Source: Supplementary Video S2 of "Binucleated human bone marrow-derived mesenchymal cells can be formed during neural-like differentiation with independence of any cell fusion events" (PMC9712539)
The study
The authors put cultured human bone marrow-derived mesenchymal stromal cells (hBM-MSCs, from healthy volunteers, passage 3-4) into a neural induction medium and follow individual living cells and their nuclei by time-lapse microscopy.

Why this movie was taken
It is part of the description of cell morphology in these cultures. Cells sit on collagen IV-coated plastic or glass, spend 2 days in serum-free basal medium, then receive induction medium (retinoic acid, dibutyryl cAMP, BDNF, GDNF, IGF-1). The view is a single square transmitted-light panel that looks like phase contrast, with a grey-green tint, on a black background. Cultures were transfected with histone H2B-GFP, a nuclear label, but no fluorescence is evident in the two frames checked. The methods give one image every 30 min within the first 71 h after induction medium was added; the exact period covered by this clip is not stated. No clock or scale bar is seen in those frames.

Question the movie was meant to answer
How do the shape and outline of individual cells change, if at all, over time in induction medium?

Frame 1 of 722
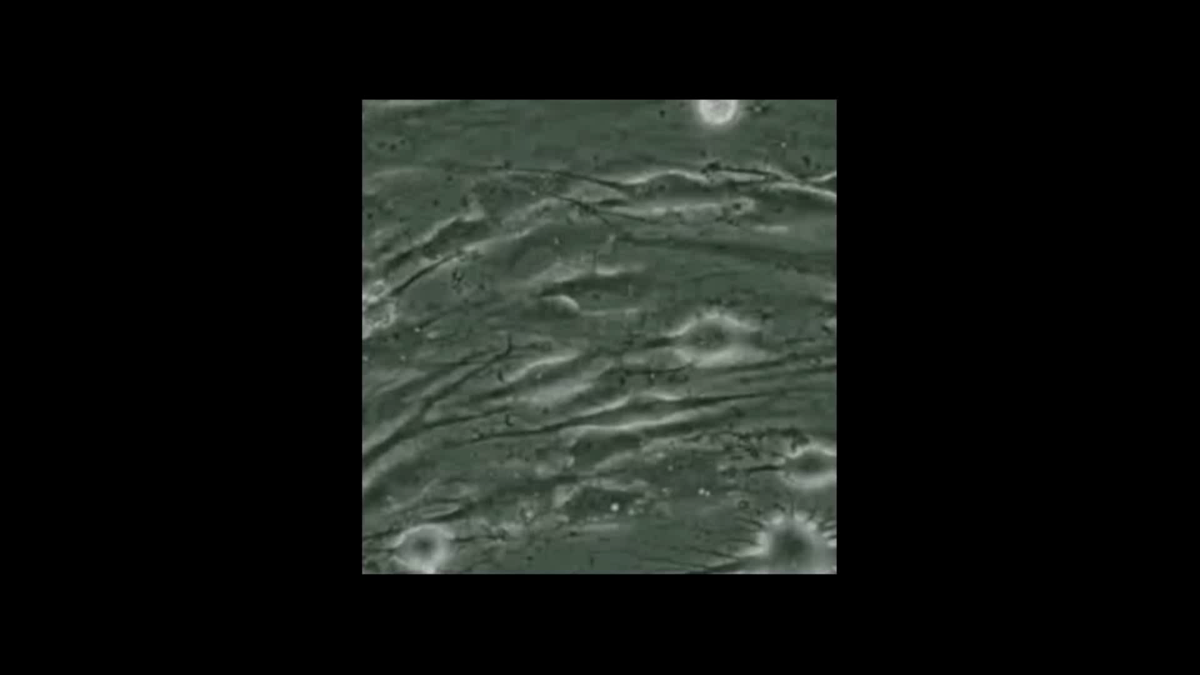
These human bone marrow stromal cells are mostly still in their mesenchymal form: long, flat spindles lying side by side in a loosely aligned sheet. Such cells normally hold this shape by gripping the matrix, here collagen IV, through integrin-based focal adhesions and pulling on them with actomyosin stress fibres, while microtubules support the long axis. Shape therefore reflects a balance between adhesion, contraction and protrusion. Retinoic acid, acting through nuclear receptors, cAMP signalling and the growth factors could each shift that balance. The movie asks whether individual cells change outline, and whether any neuron-like form arises by outgrowth of new processes or by retraction of a spread cell.

The population is already mixed. Most cells are thin enough to give little contrast, but a few have thick, haloed bodies, as expected when cytoplasm gathers around the nucleus. One, right of centre, tapers into a narrow extension. Another, near the lower right corner, is ringed by radial spikes that look like retraction fibres, suggesting it has pulled in its margin while staying anchored, although filopodia could look similar. The round cell at the upper edge could be contracted, preparing to divide or dying; a single frame cannot tell. Nor does it show how long induction has run.

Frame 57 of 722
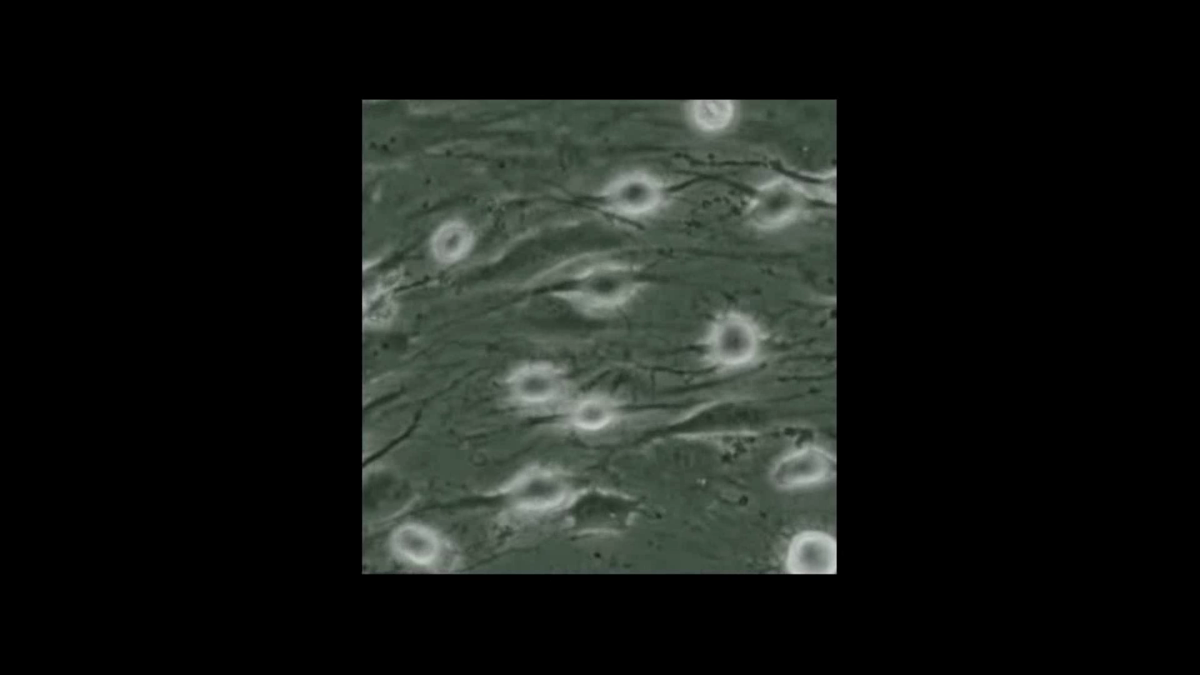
The stromal cells are giving up their flat mesenchymal spread one by one, each drawing its cytoplasm into a compact, thick body around the nucleus. The cell right of centre rounds first, followed by one at upper left, then the neighbouring pair near the centre and finally cells along the upper and lower parts of the sheet. This staggering suggests each cell crosses its own threshold rather than the sheet recoiling together.

The thin strands at their poles arise as the margin withdraws and leaves still-anchored cytoplasm behind; no growing tip is seen. The corner cell's spikes shrink as it rounds, supporting their reading as retraction fibres.

Dibutyryl cAMP is a plausible driver: in other cells, PKA activity lowers RhoA signalling, dissolving stress fibres and loosening focal adhesions. Mitotic rounding seems unlikely for so many cells, since none visibly divides, and the cell at the upper edge stays round throughout. Stress-induced detachment remains possible, although the newly rounded cells show no obvious fragmentation.

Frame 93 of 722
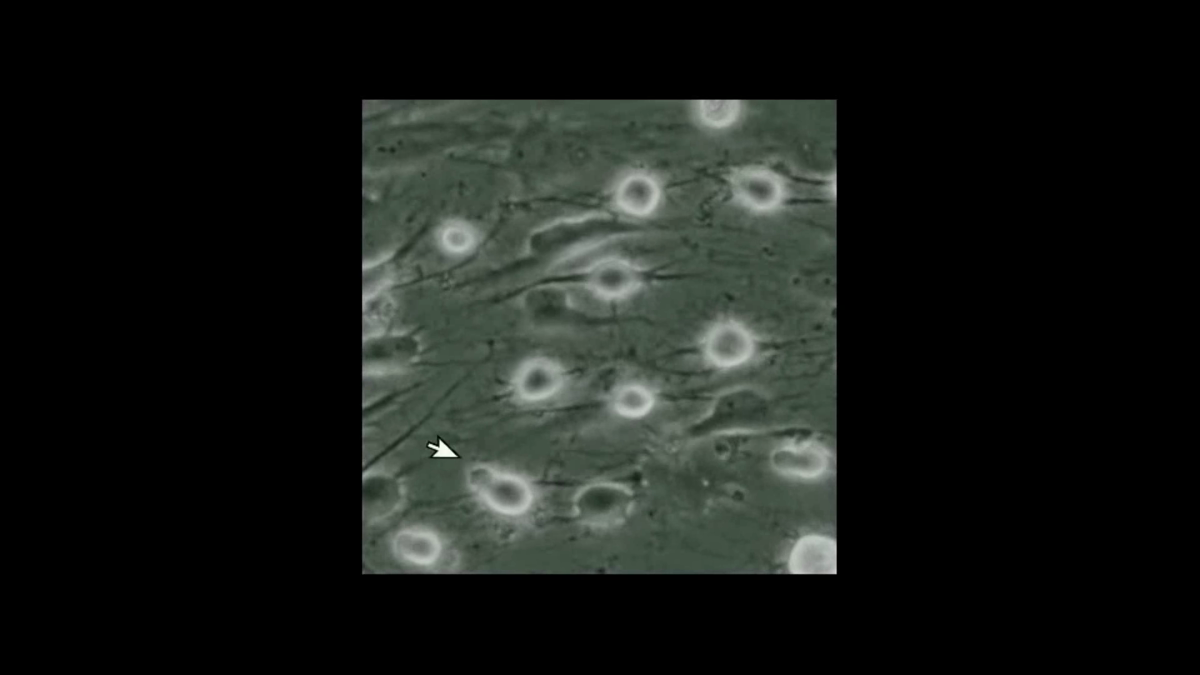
Rounding is nearly complete in the cells that had started, and one of them now begins to push outward. The cell in the lower left part of the sheet pulls in its tapered poles and becomes nearly oval, then teardrop-shaped. From the narrow side a small rounded lobe emerges, the site the authors' arrow marks. The lobe leans away from the line of the old left-hand strand, so it is probably new protrusion rather than a retraction remnant. The nucleus is the likeliest cause: in an H2B-GFP movie of such cells from the same study (Supplementary Video S7) the labelled nucleus fills similar lobes, and in related cultures the lobes are almost devoid of actin filaments (PMC10848534). A pressure-driven bleb is possible and an actin-driven extension less likely, but no nuclear label is visible here.

Rounded cells also remain motile: the right-hand member of the central pair moves away from its neighbour along the sheet's axis, while thin strands still tether several bodies. Flatter cells beside them contract into dark, sharply edged bodies, extending the staggered response. None of the newly rounded cells divides or fragments, which favours live remodelling over death.

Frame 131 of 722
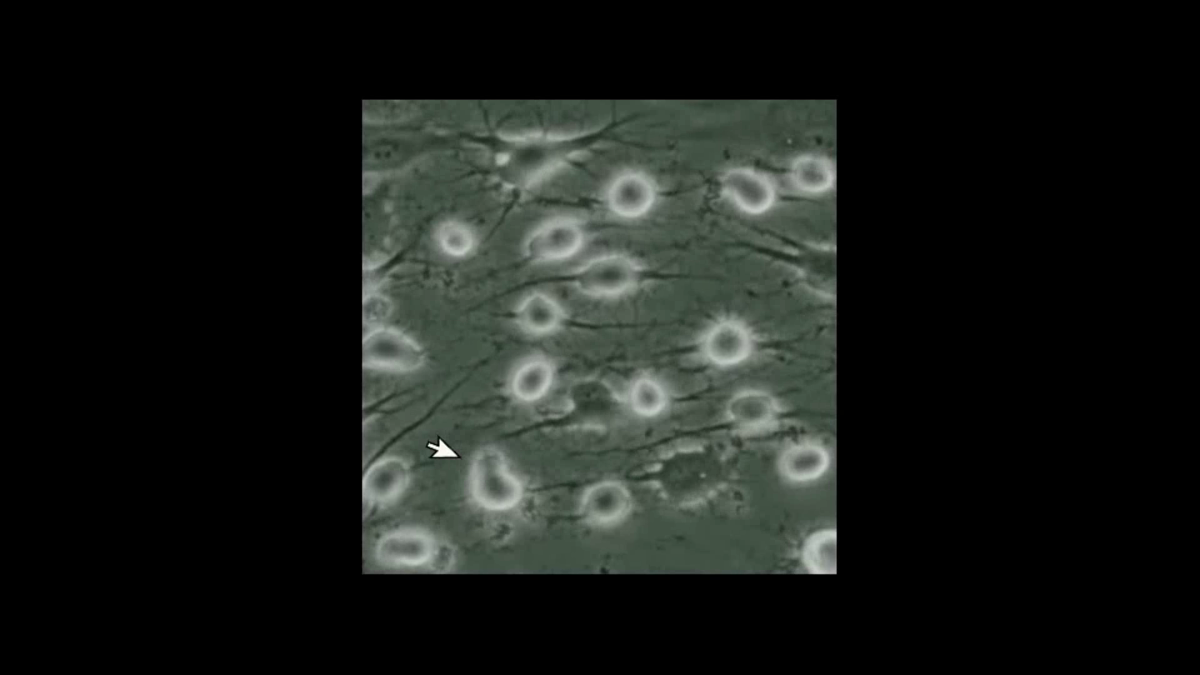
The second wave of stromal cells is now collapsing. The flat cells beside the central pair, at lower right and near the upper edge condense at different times, some becoming haloed ovals while others are still mid-retraction with scalloped margins. The margin probably yields between persisting adhesions as actomyosin tension pulls it inward. The upper-left cell is most telling: its branched, neuron-like arms emerge as its broad sheet withdraws, so retraction alone can produce this outline.

The arrowed cell keeps its lobe, broadens it and swings it from the old left pole toward the upper side, while the strands on its other side stay in place. That persistence over several images argues against a single brief bleb, and the blunt, unanchored-looking lobe is not a neurite. A nucleus moving round beneath the membrane would explain a lobe that travels while the body stays put. The rounded lower-right cell loses its lobe and turns, showing that such asymmetry can reverse. Another rounded cell travels in from the right edge, so compact cells remain mobile and mechanically active.

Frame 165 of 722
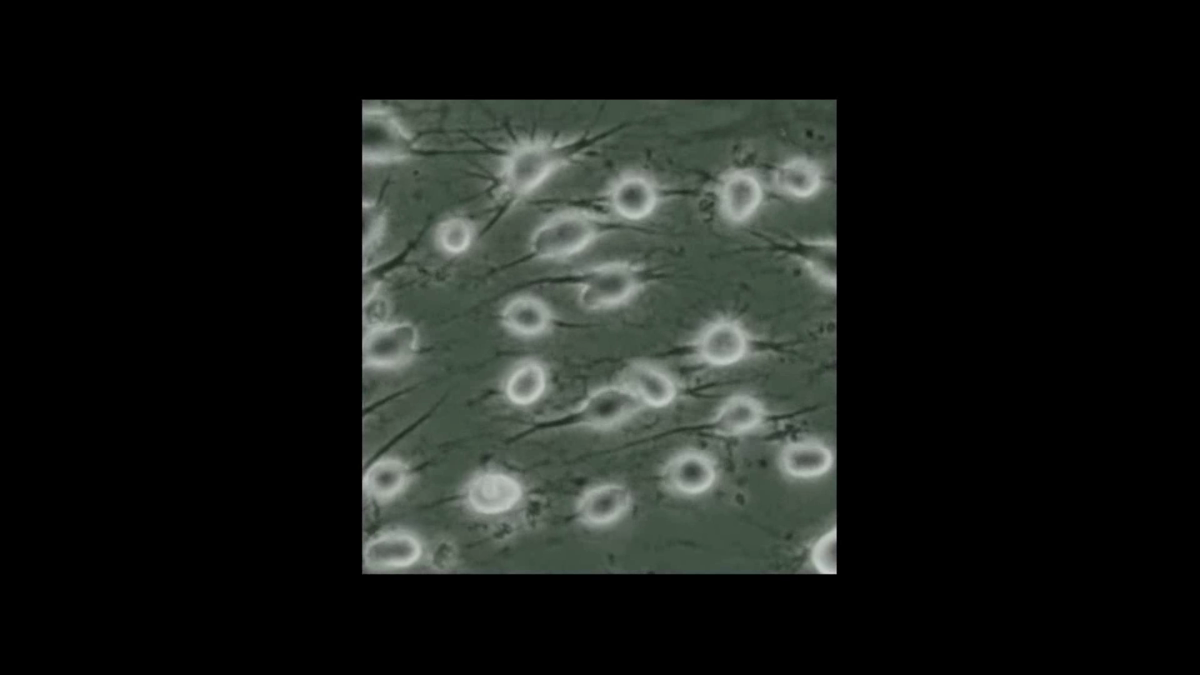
The second wave finishes rounding, and the compact cells now bulge and shift lobes. The lower-right stromal cell goes from a scalloped flat sheet to a compact haloed body in a few images, as if its remaining adhesions failed in quick succession. The flat cell beside the central pair contracts more slowly, ending as a spindle with one tapered arm along its old pole. The upper-left cell's body thickens while its branches stay where its margin had been, so the starburst still looks like retraction.

The arrowed cell swings its lobe across the upper side to the right, and the lobe then leaves its outline, so the body turns into a bright oval. The brightness suggests a thicker cell, as expected if the lobe and the nucleus inside it have moved over or under the body; lobes of such nuclei can lie in different planes (PMC10848534). True reabsorption would also remove the lobe from view, but either way it has not become a neurite. Similar blunt lobes arise on the left-edge cell and the middle spindle, so nuclear repositioning probably begins in several cells soon after they round, though a local cortical bulge remains possible.

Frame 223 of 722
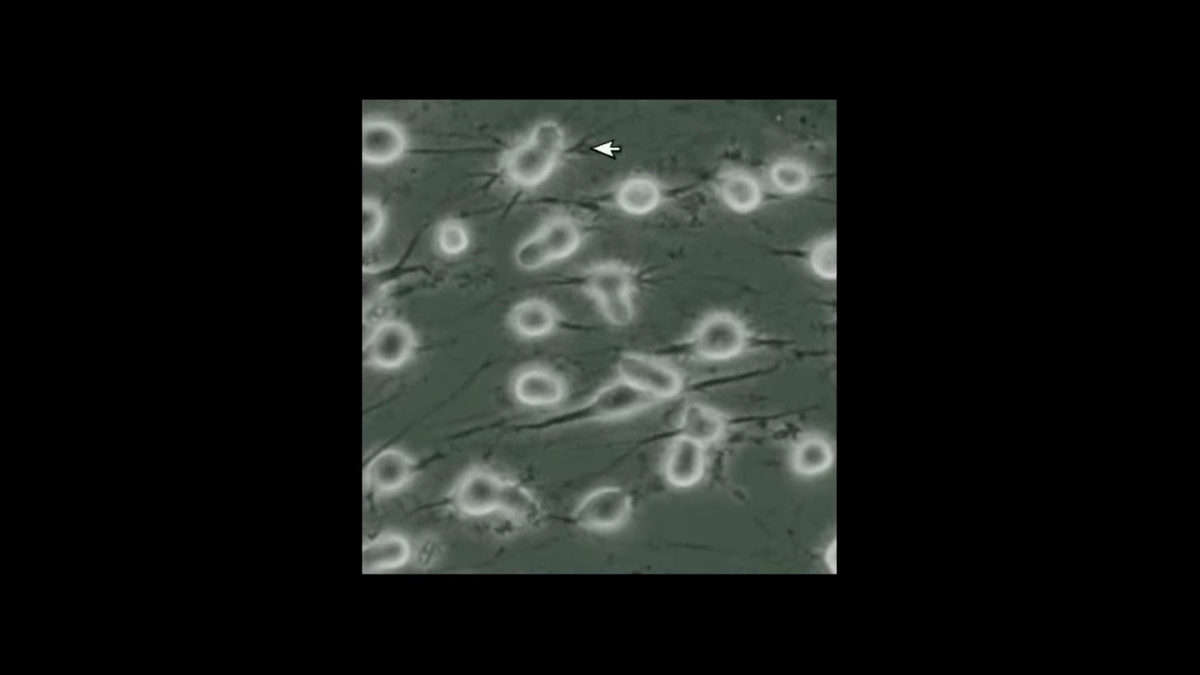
Protrusion now dominates over retraction as the compact stromal cells push out larger, longer-lived lobes. The middle spindle cell makes the clearest one: its lobe swings from the lower left to point straight down and lengthens into a blunt finger, perpendicular to the old polar strands, so it is new outgrowth. Its upper-left neighbour extends a broad lobe and becomes peanut-shaped.

The starburst cell completes the sequence. Its branches mostly thin or vanish as it rounds, confirming that the neuron-like outline was a passing stage of retraction, and it then pushes out a lobe that moves from its right side to its upper side.

The previously arrowed cell's lobe reappears on top and sweeps right, as expected if it had only been folded over the body. Such mobile, smooth-rimmed lobes fit a finger-shaped nucleus travelling round the cell and pushing the membrane ahead of it, as the nuclear label shows in Supplementary Video S7; what moves the nucleus is not known, and this movie cannot show it. A lobed lower-right cell also travels into contact with a neighbour, showing that rounding has not stopped motility.

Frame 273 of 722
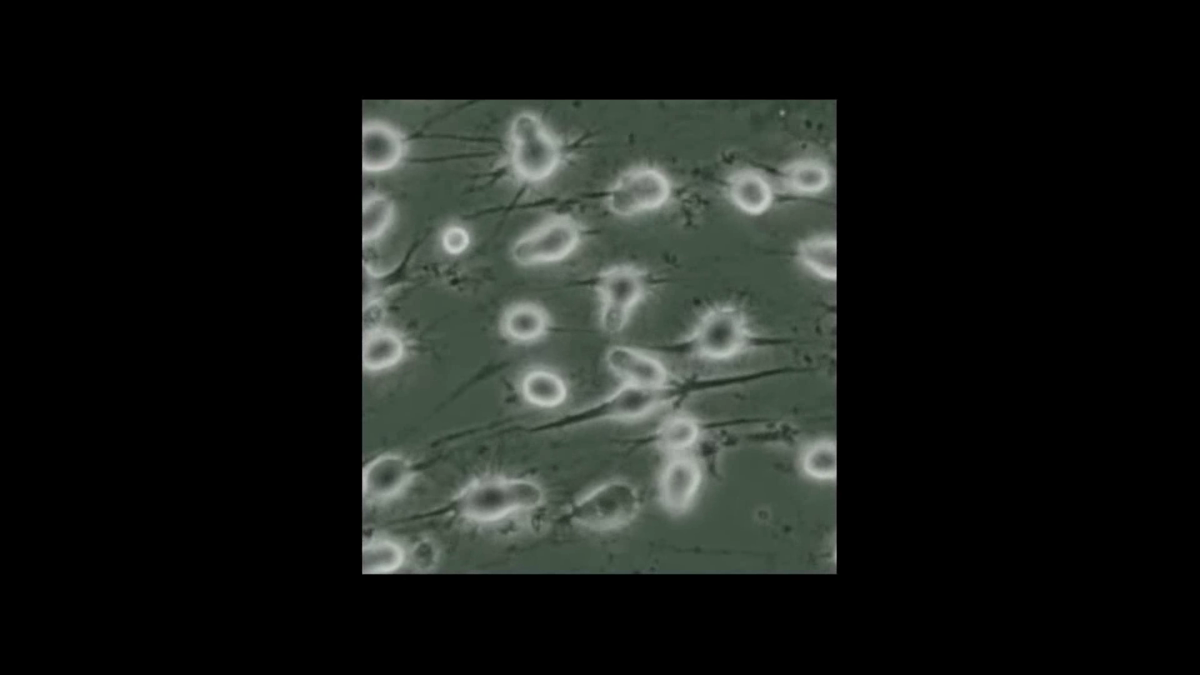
The compact stromal cells now hold their lobes while steering them, so shape change has become reorientation more than new collapse. The starburst cell's lobe swings across its top from right to left while many of its anchored strands remain in place. The cell can therefore reposition its contents, probably the nucleus, without turning its whole body or releasing its substrate attachments. The middle cell's downward finger persists and tilts only slightly, and its upper-left neighbour keeps its broad lobe. Such long lifetimes make simple blebs less likely, since in other cells these usually retract within minutes. A single compact spot also becomes visible inside the middle cell's finger and moves with it; it could be a nucleolus, which would place the nucleus there, or another organelle.

New lobes keep arising: the elongated cell in the central cluster sharpens a rounded end, and late on, a previously round cell in the upper centre bulges leftward. The lower member of the touching lower-right pair pivots sideways and back, so contact has not locked the two together. Other cells stay round or oval, showing that lobing is not synchronised. None of the lobes has tapered into a neurite.

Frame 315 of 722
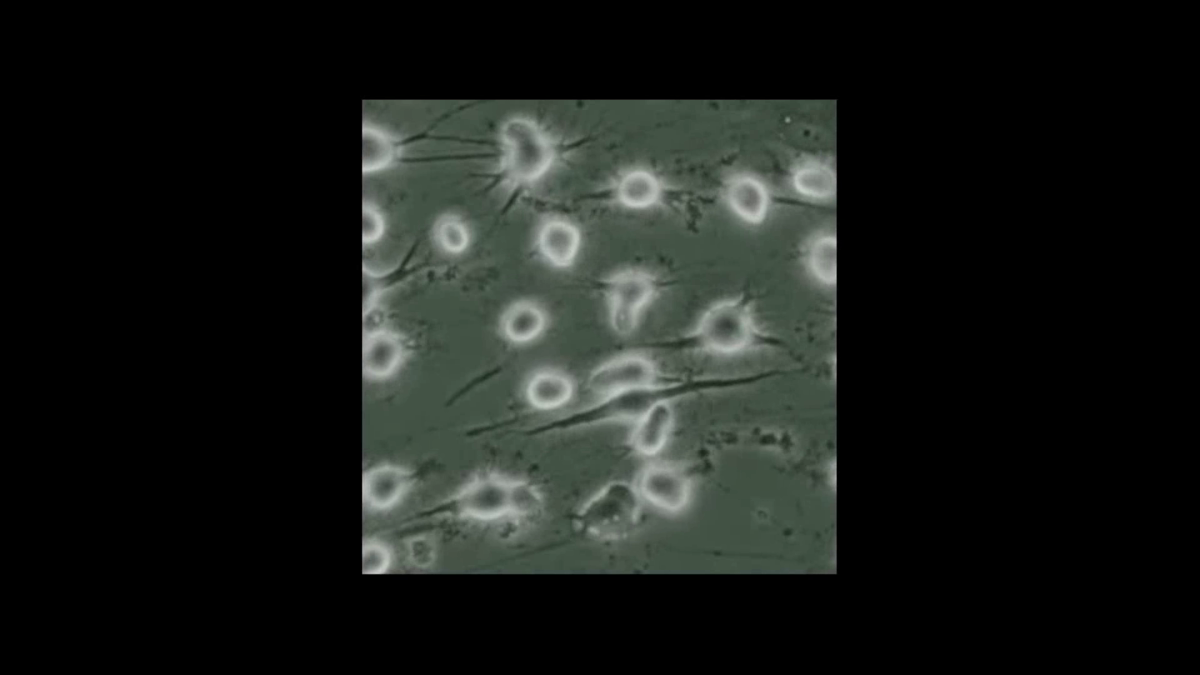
The compact stromal cells are now taking back some lobes while redirecting others, so even a long-held lobe does not commit a cell to a new shape. The upper-left neighbour of the middle cell loses its broad lobe within one image and turns into a bright disc, briefly pushes a lobe out in another direction, then rounds again. The upper-centre cell reabsorbs its lobe more slowly, with its polar strands still attached. By contrast, the middle cell keeps its downward finger, with its compact spot still inside, and the starburst cell bends its lobe into a broad shoulder. If nuclei make the lobes, these different lifetimes would reflect how long each nucleus stays extended against the membrane before it rounds up or moves on.

In the touching lower-right pair, the upper cell first bulges left, then turns upward; its right-hand tether shortens and disappears, and it elongates against the central spindle cell, leaving its partner. Loss of that anchor probably freed it to move. The spindle cell looks bipolar and neuron-like, but its arms follow older strands and the right one shortens at its far end, favouring remnant processes over neurite growth.

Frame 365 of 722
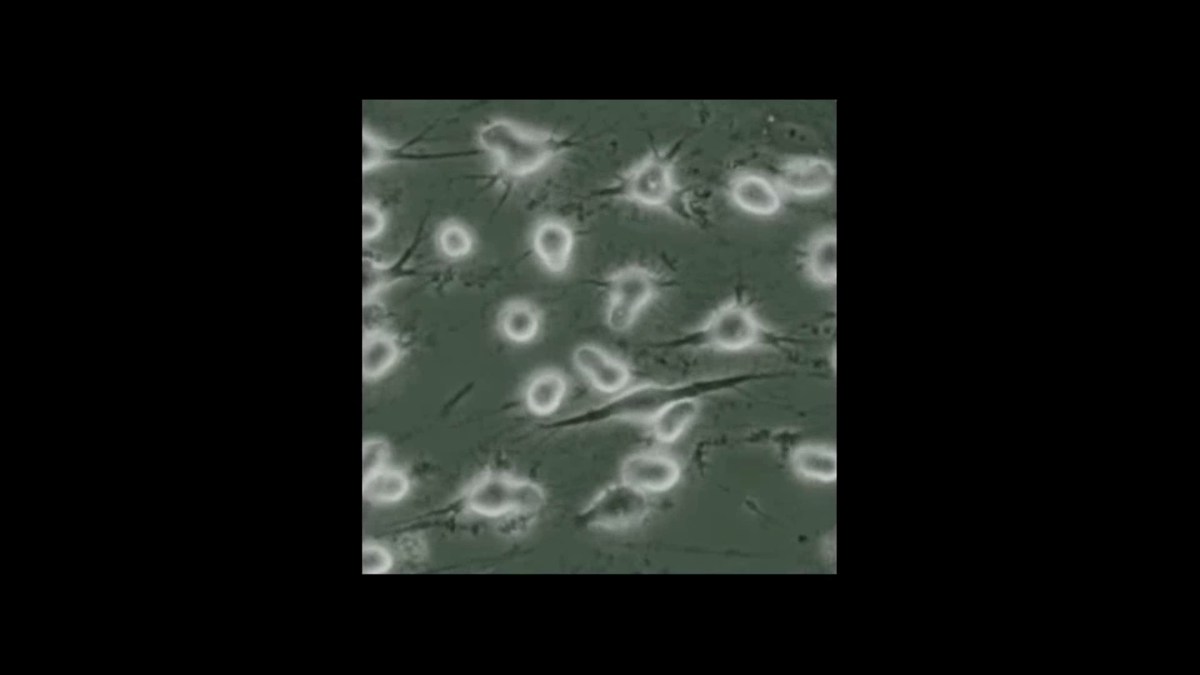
The compact stromal cells keep steering their lobes, but two tethered cells now also extend fine new processes. The upper-centre cell turns from round to star-shaped, with thin spikes pointing upward where no strands lay before, so margin withdrawal does not readily explain them. The right-centre cell raises a similar thin process, then shortens it. These could be actin-rich filopodia probing the substrate, or short-lived neurite-like processes; persistence will tell.

Elsewhere, the middle cell's upper-left neighbour swings a lobe from its left side toward its top, reabsorbs it, then bulges slightly downward. The cell above the spindle turns its end upward, becomes peanut-shaped and moves off, while the cell below pivots along the spindle's flank. The spindle's left arm shortens and its side strand disappears, strengthening the remnant interpretation. Movement of the nucleus inside these weakly attached bodies probably turns their outlines, and migrating cells of this kind have been reported to carry the nucleus at the front (PMC10848534). Rounded cells also travel: one enters at lower right, and two at upper right meet.

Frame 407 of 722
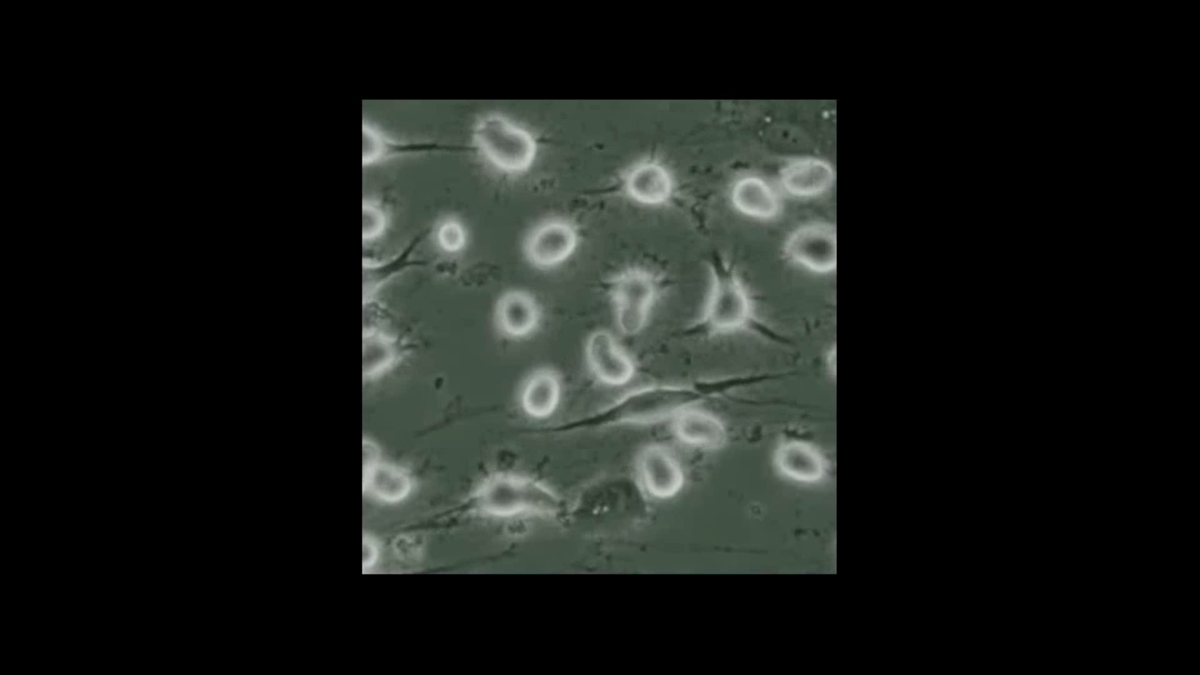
One stromal cell now turns a fine protrusion into a lasting process, while another gives its protrusions up. The right-centre cell re-extends its thin upward spike, then draws its body into the base, so the process broadens, forks at the tip and leaves the cell tripolar. Its lower-left tether shortens meanwhile. This fits new adhesion at the tip with traction pulling the body forward, perhaps an early neurite-like process, though the shape alone does not show neuronal identity. The upper-centre cell's spikes lengthen, thin and vanish as it rounds, more like exploratory filopodia.

The starburst cell sheds most remaining branches and becomes oval. The arrowed cell's right-hand lobe flattens into a taper, probably because the margin around it re-adheres, so blunt lobes can change character. Beneath the spindle, two compact cells press together, then separate, showing no lasting junction. The haloed cell beside them loses its halo within an image or two and becomes a broad, flat, granular sheet. Its wide, continuous body suggests that it is respreading, the first compact cell to do so, although degeneration is not excluded.

